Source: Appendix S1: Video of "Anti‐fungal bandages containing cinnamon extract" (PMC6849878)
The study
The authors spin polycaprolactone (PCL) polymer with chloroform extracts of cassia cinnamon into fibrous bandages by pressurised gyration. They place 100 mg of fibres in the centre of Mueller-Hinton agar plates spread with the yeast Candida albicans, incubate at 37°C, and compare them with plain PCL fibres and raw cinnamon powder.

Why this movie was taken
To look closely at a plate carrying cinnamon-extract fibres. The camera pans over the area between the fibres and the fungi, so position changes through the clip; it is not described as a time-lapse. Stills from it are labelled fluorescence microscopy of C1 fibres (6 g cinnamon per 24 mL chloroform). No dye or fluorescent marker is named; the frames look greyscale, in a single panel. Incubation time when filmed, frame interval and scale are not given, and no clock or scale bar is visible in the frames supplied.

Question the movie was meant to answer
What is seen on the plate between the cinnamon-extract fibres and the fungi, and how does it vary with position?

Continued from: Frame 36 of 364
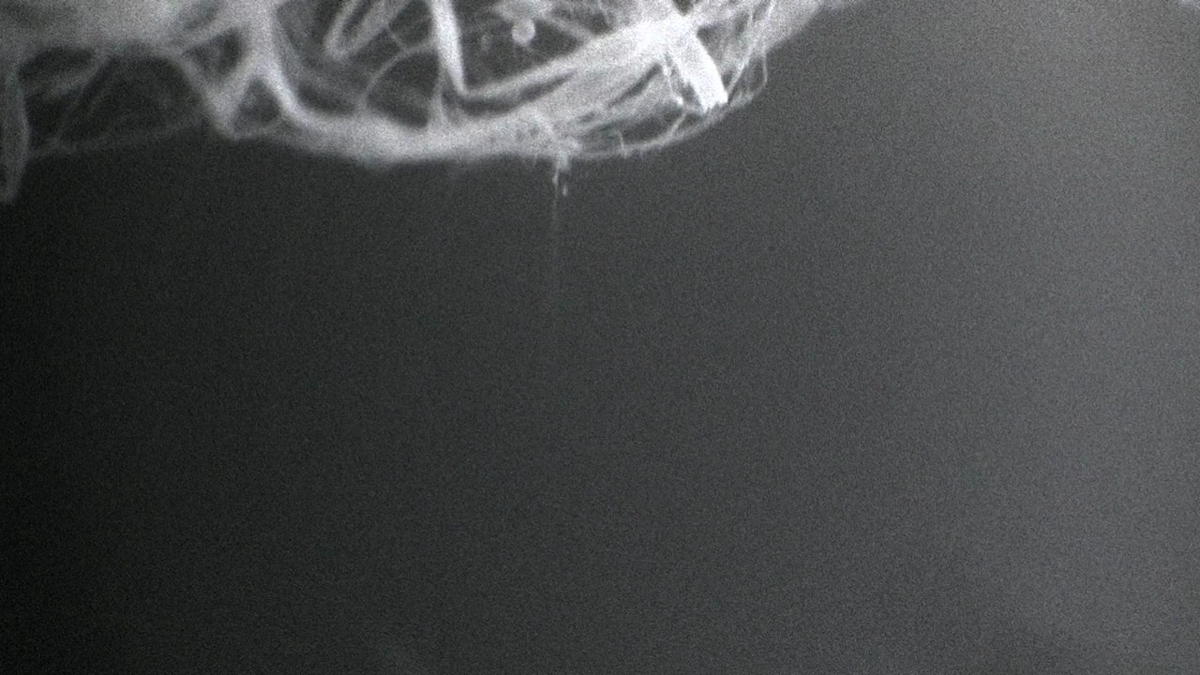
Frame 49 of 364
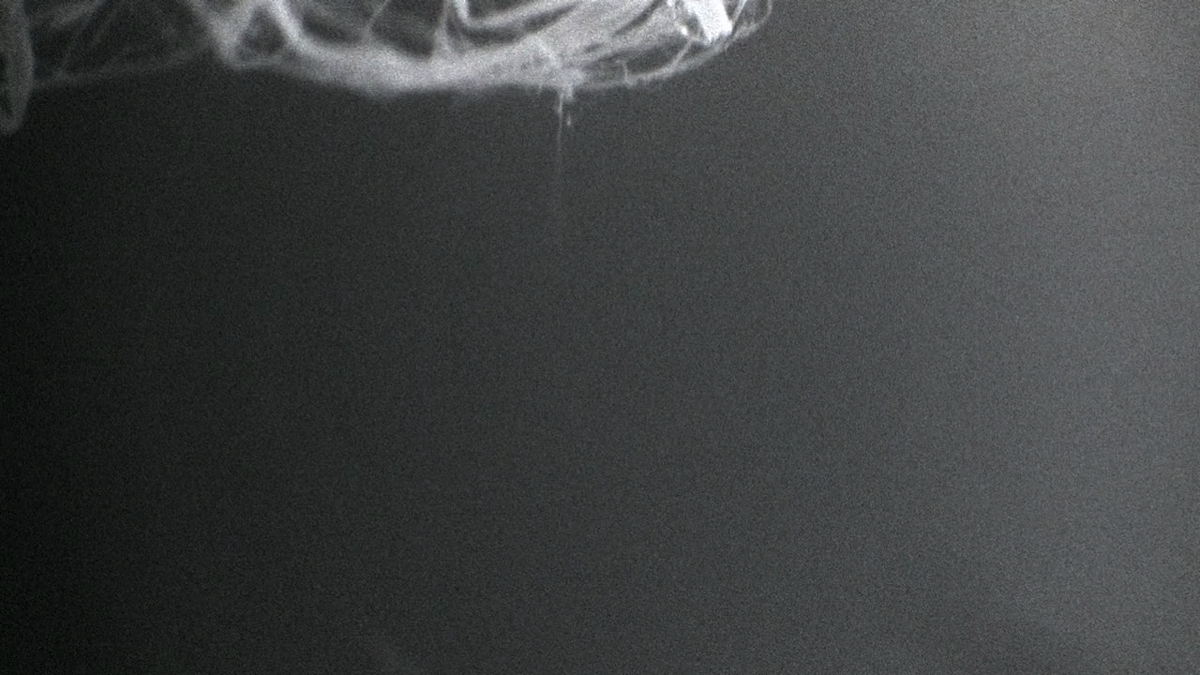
The fibres and yeast show no visible response over these 13 frames. The mat edge slows almost to a standstill as the pan eases, then moves off again, with its strands in the same arrangement.

The slowdown gives another nearly still view of the thread, which has the same length from its tufted base as it did before the pan began. It is therefore a real filament that has not visibly extended, although *Candida* hyphae typically extend too slowly for a clip this short to show. With no septa, branches or cell outlines resolved, a drawn-out polymer wisp remains the simplest guess over a hypha. The speck beside it keeps its offset, so it is attached or settled.

The faint shading at the far edge again stays put while the mat moves, so it is probably optical, not *Candida* growth. The agar still shows no recognisable colonies, which is compatible with inhibition but does not demonstrate it.

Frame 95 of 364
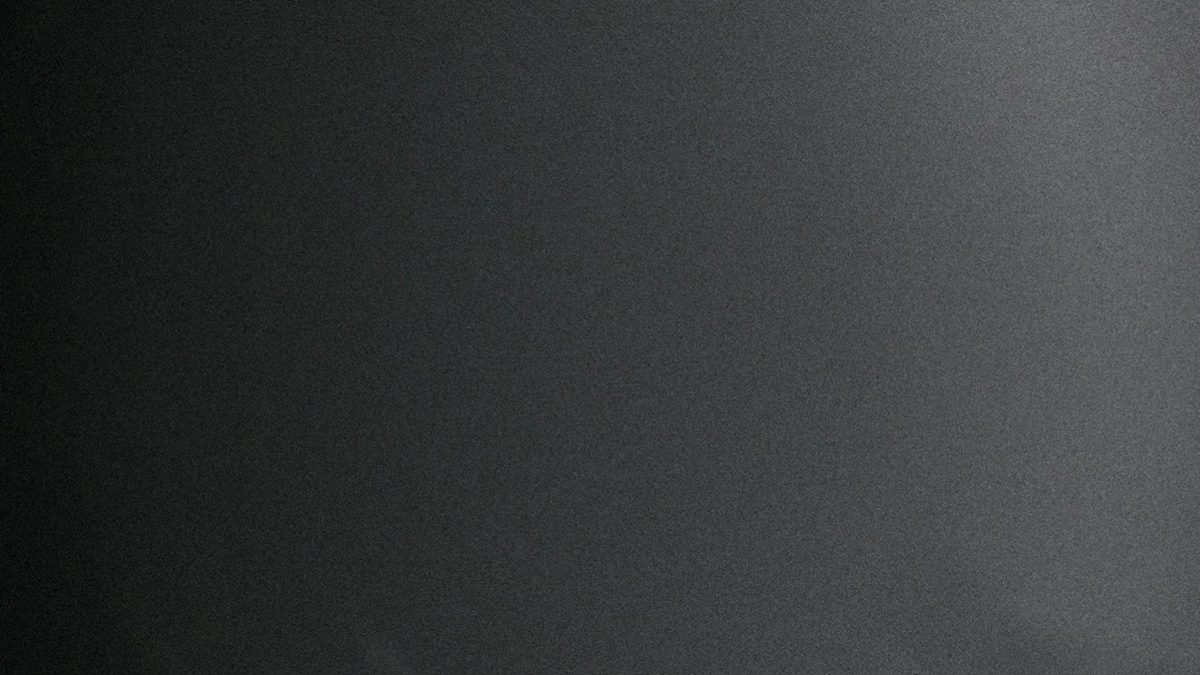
The pan has crossed from the mat onto agar with no visible yeast growth. The last fibres leave the view within about eight frames of the previous note, and no colony, yeast cluster or hypha can be recognised from then on. A clear strip is what cinnamaldehyde would be expected to produce by diffusing out and stopping *Candida* from budding into a lawn. However, an even lawn that is dim or out of focus could look just as featureless, so inhibition still needs a visible growth edge for comparison.

The halo that accompanied the mat dies away within several frames of its exit, while the agar's strong side-to-side glow hardly changes. The side-to-side glow therefore fits uneven illumination, and the halo belonged to the mat. Scattered fibre light and autofluorescent compounds close to the fibres would both disappear this way, so neither release nor its reach can be read from it. No sharp landmarks are left to follow the pan, so the full width of this apparently empty zone cannot be judged, but it spans at least one whole field beyond the mat.

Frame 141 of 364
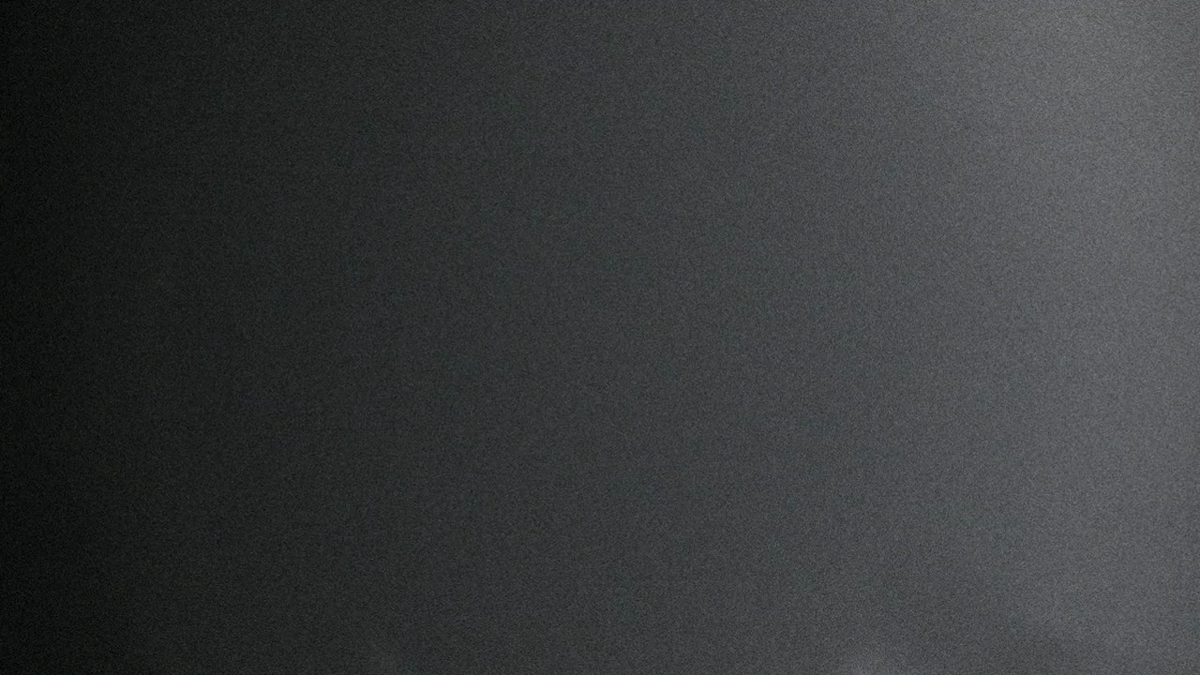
The yeast still shows no recognisable growth along this stretch: no colony, cell cluster or hypha appears over 46 frames. That remains compatible with cinnamon compounds suppressing budding beyond the mat, but no growth edge gives the comparison needed. The glow across the agar also keeps almost the same pattern, again favouring uneven illumination over a gradient of fluorescent compounds.

One faint, blurred bright patch appears at the very edge of the field late in the interval and is still there in the current frame. It could be the first out-of-focus *Candida* growth, a stray polymer fragment or an optical effect, and no outline separates these. It barely shifts between its two sightings, so either the pan is slow here or the patch is not on the agar. A fainter smudge along the same edge stays put throughout, so it is probably optical. Whether the new patch sharpens or travels with the pan should help decide.

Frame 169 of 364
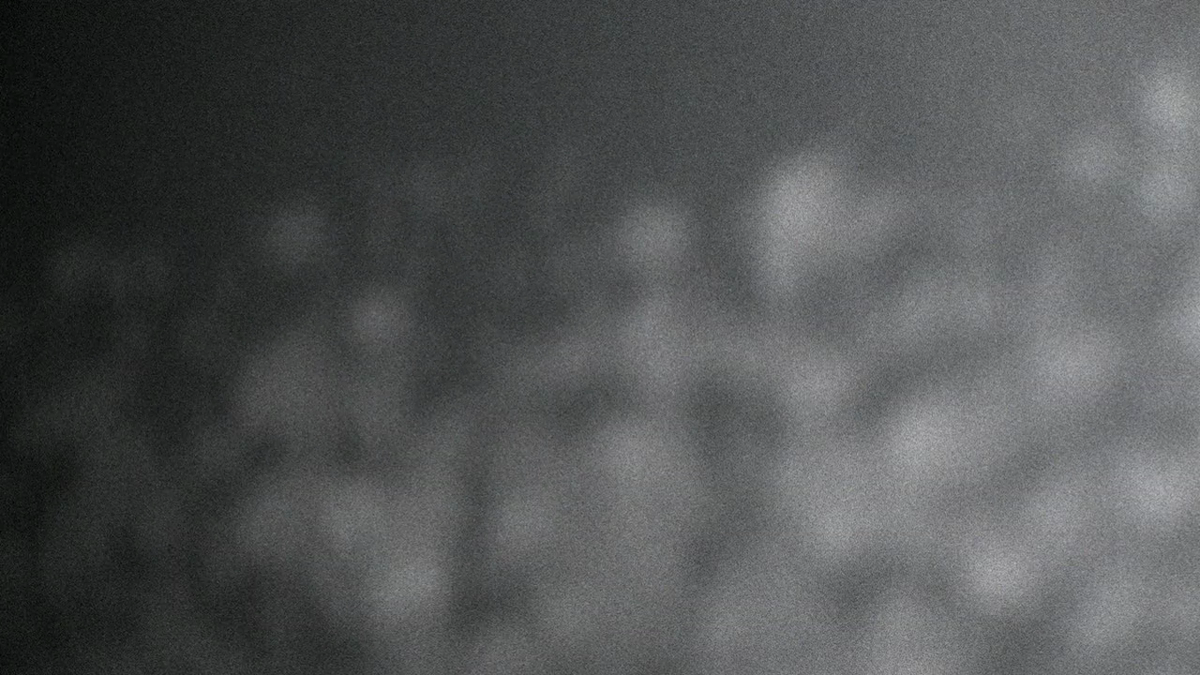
The pan has probably reached the edge where *Candida* growth resumes. A ragged front of rounded, clumped patches enters, isolated at its margin and merging behind it, as colonies budding into a confluent lawn would look out of focus. The patches keep their arrangement as they cross the field, so the pan is revealing them rather than the yeast advancing.

The faint patch at the edge last time now travels across the field ahead of the front, so it lies on the plate and is not optical. It may be a small outlying colony or a stray fragment.

The lawn shows up even when blurred, which makes a comparable lumpy lawn hidden in the empty strip unlikely. Growth resuming over a short distance fits cinnamon compounds falling below an inhibitory threshold, although uneven spreading of the inoculum could also leave an edge. Single cells could still be missed, and a blurred fibre clump is not excluded until focus improves. Patches are brighter where the background is brighter, so brightness does not measure yeast density.

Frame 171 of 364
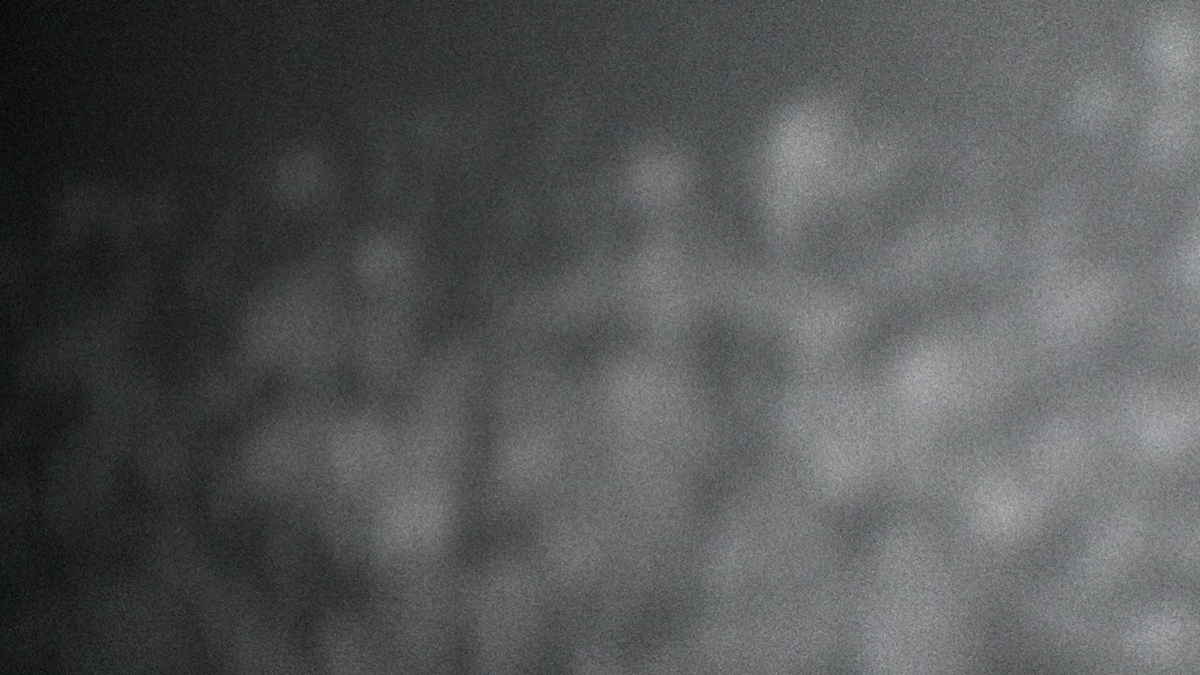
The presumed *Candida* growth shows no visible change over these two frames; the pan is carrying its edge across the field. The patches and the darker gaps between them shift together by the same amount and keep their spacing, so the gaps are probably real thinner or bare places in the growth, not shading from the optics. Budding or colony spread would be far too slow to produce this movement.

The newly exposed strip behind the front also carries patches, so growth continues inward instead of forming only a thin rim. That fits a lawn resuming outside an inhibited zone, although a broad blurred fibre clump would also continue. The outermost patches are sparser but not clearly smaller than those behind. Graded cinnamon inhibition might leave smaller colonies at the margin, but blur sets a minimum apparent size, so this neither supports nor excludes a dose gradient. Cell shape remains unresolved, so yeast and hyphae cannot be distinguished.

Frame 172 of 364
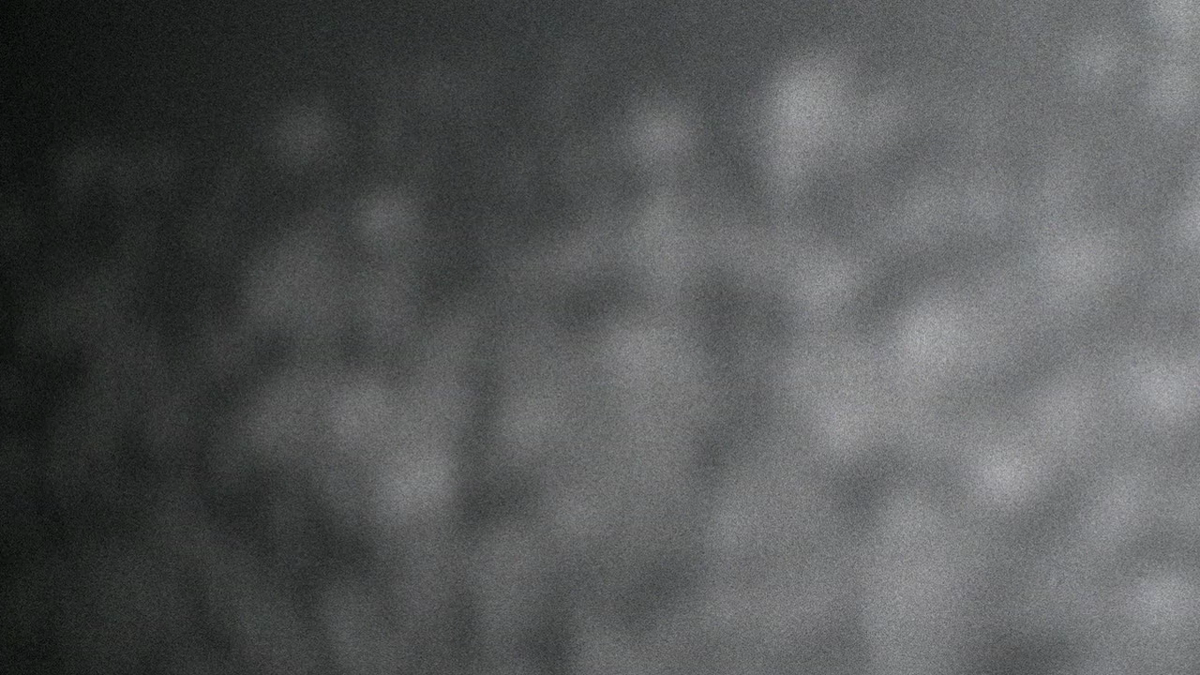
The presumed *Candida* growth shows no visible change in this single-frame step; the pan carries the whole front a little farther across the field. Near and far patches shift by about the same amount, as expected of material lying on one agar surface, and a single frame gives yeast no time to bud or spread.

One of the larger patches at the margin keeps a tapered tail while neighbouring patches stay round. Pan smear should have drawn out all of them, so the tail is probably real, perhaps two clumps or colonies of unequal size overlapping in the blur. Colonies that start close together commonly merge this way, but a bent piece of fibre could look similar.

The thin strip newly exposed behind the front is again patchy, consistent with growth continuing beyond the apparently empty zone. It adds little evidence that cinnamon compounds set this boundary, and no cell outlines are resolved.

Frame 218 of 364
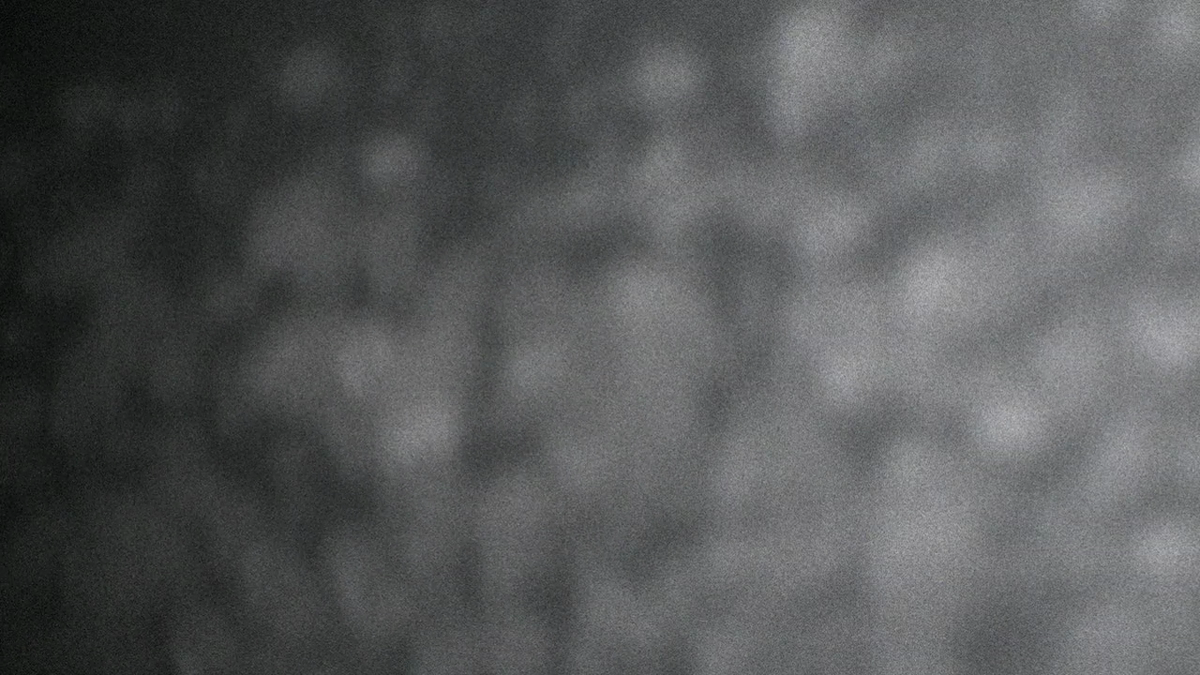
The presumed *Candida* growth does not visibly change here. The pan carries its edge a little farther across the field within about the first eight frames, then stops. For the rest of the interval the patches and gaps stay in place, with none spreading, merging or drifting. That fits cells anchored in colonies on agar, since *Candida albicans* does not swim, but a settled fibre clump would stay just as still.

The tapered patch at the margin keeps its tail with the pan stopped, which rules out motion smear and leaves overlapping clumps or a piece of fibre as explanations. The patches soften together midway and end slightly crisper, so this is probably refocusing, not a change in the yeast or its fluorescence.

Even so, no looping strands like those of the mat emerge, which modestly favours lumpy growth over fibre. Cell outlines remain unresolved, and this stationary view adds nothing about whether cinnamon compounds set the boundary.

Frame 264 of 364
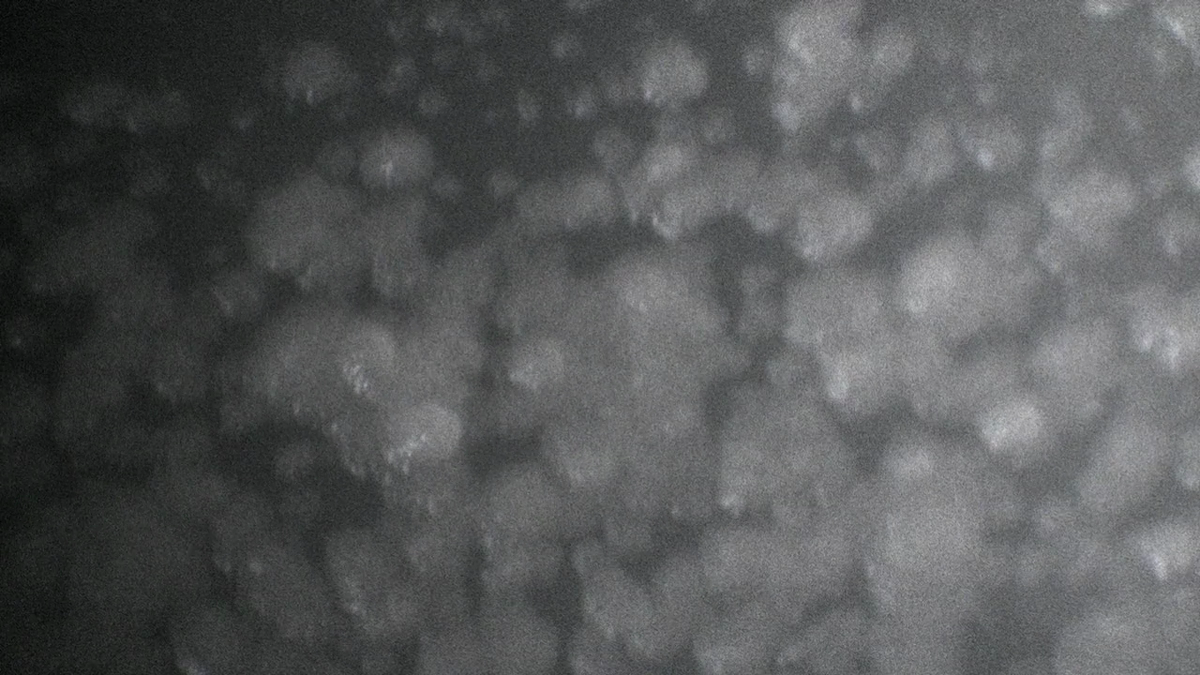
The presumed *Candida* growth is now resolved as a crowded mass of rounded lumps. They hold their positions while their outlines sharpen together, so this is refocusing, not growth. Their very uneven sizes and lobed, merging shapes fit budding colonies or cell clumps better than single yeast cells. No looping strands appear, making a fibre clump much less likely. The tapered patch resolves into several lumps, favouring overlapping colonies over a bent fibre.

Focus also revises my note that the outermost patches were not clearly smaller: many tiny, separate lumps lie among a few larger ones at the margin, while behind them large lumps merge. Sparse colonies usually have more nutrients and grow larger, so the small ones could reflect slowed or late growth under residual cinnamon compounds. Dose alone is not enough, though, because large lumps sit beside tiny ones at the same distance. In azole disk tests a *Candida* subpopulation can grow slowly inside the inhibited zone (PMC13689009), and something similar is possible here; uneven inoculum or settled debris would also fit. Pinpoint glints suggest that reflected light contributes, so brightness is not purely fluorescence. No hyphae are recognisable, but individual cells remain unresolved.

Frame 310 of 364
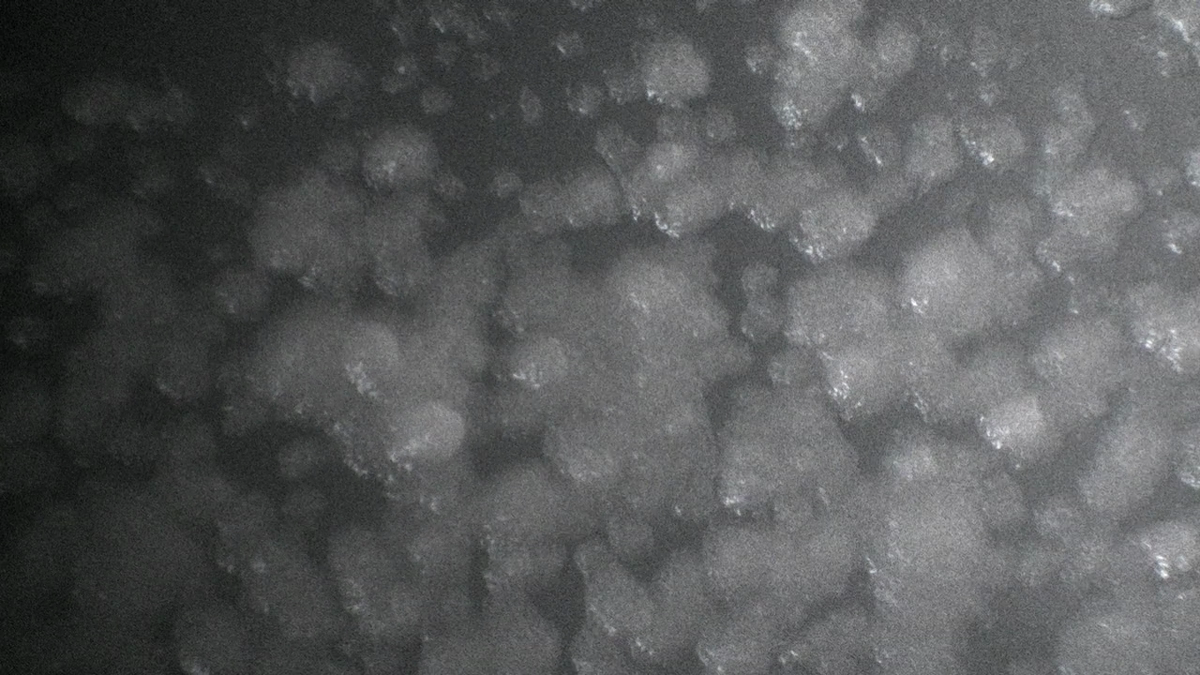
The presumed *Candida* growth does not change; finer focus, gained mostly in the first half of the interval and then held, shows its structure better. No lump enlarges, buds off, merges or drifts, as expected of packed, non-swimming yeast in so short a clip.

The lumps now have grainy, ragged margins, and their glints resolve into clusters of tiny points, mostly on the same flank of each lump. That consistency suggests light reflecting from raised, rough mounds, and strengthens the case that brightness is not purely fluorescence. The small lumps at the front share this texture, so they are probably the same material as the large ones.

The grains could be cells or cell clusters at colony surfaces, but without a scale this is a guess. *Candida albicans* colonies are usually smooth and domed, so the ragged texture makes me less confident than last time; dried aggregates or debris remain possible. No hyphae are recognisable, and the small-lump margin still only suggests cinnamon-slowed growth.

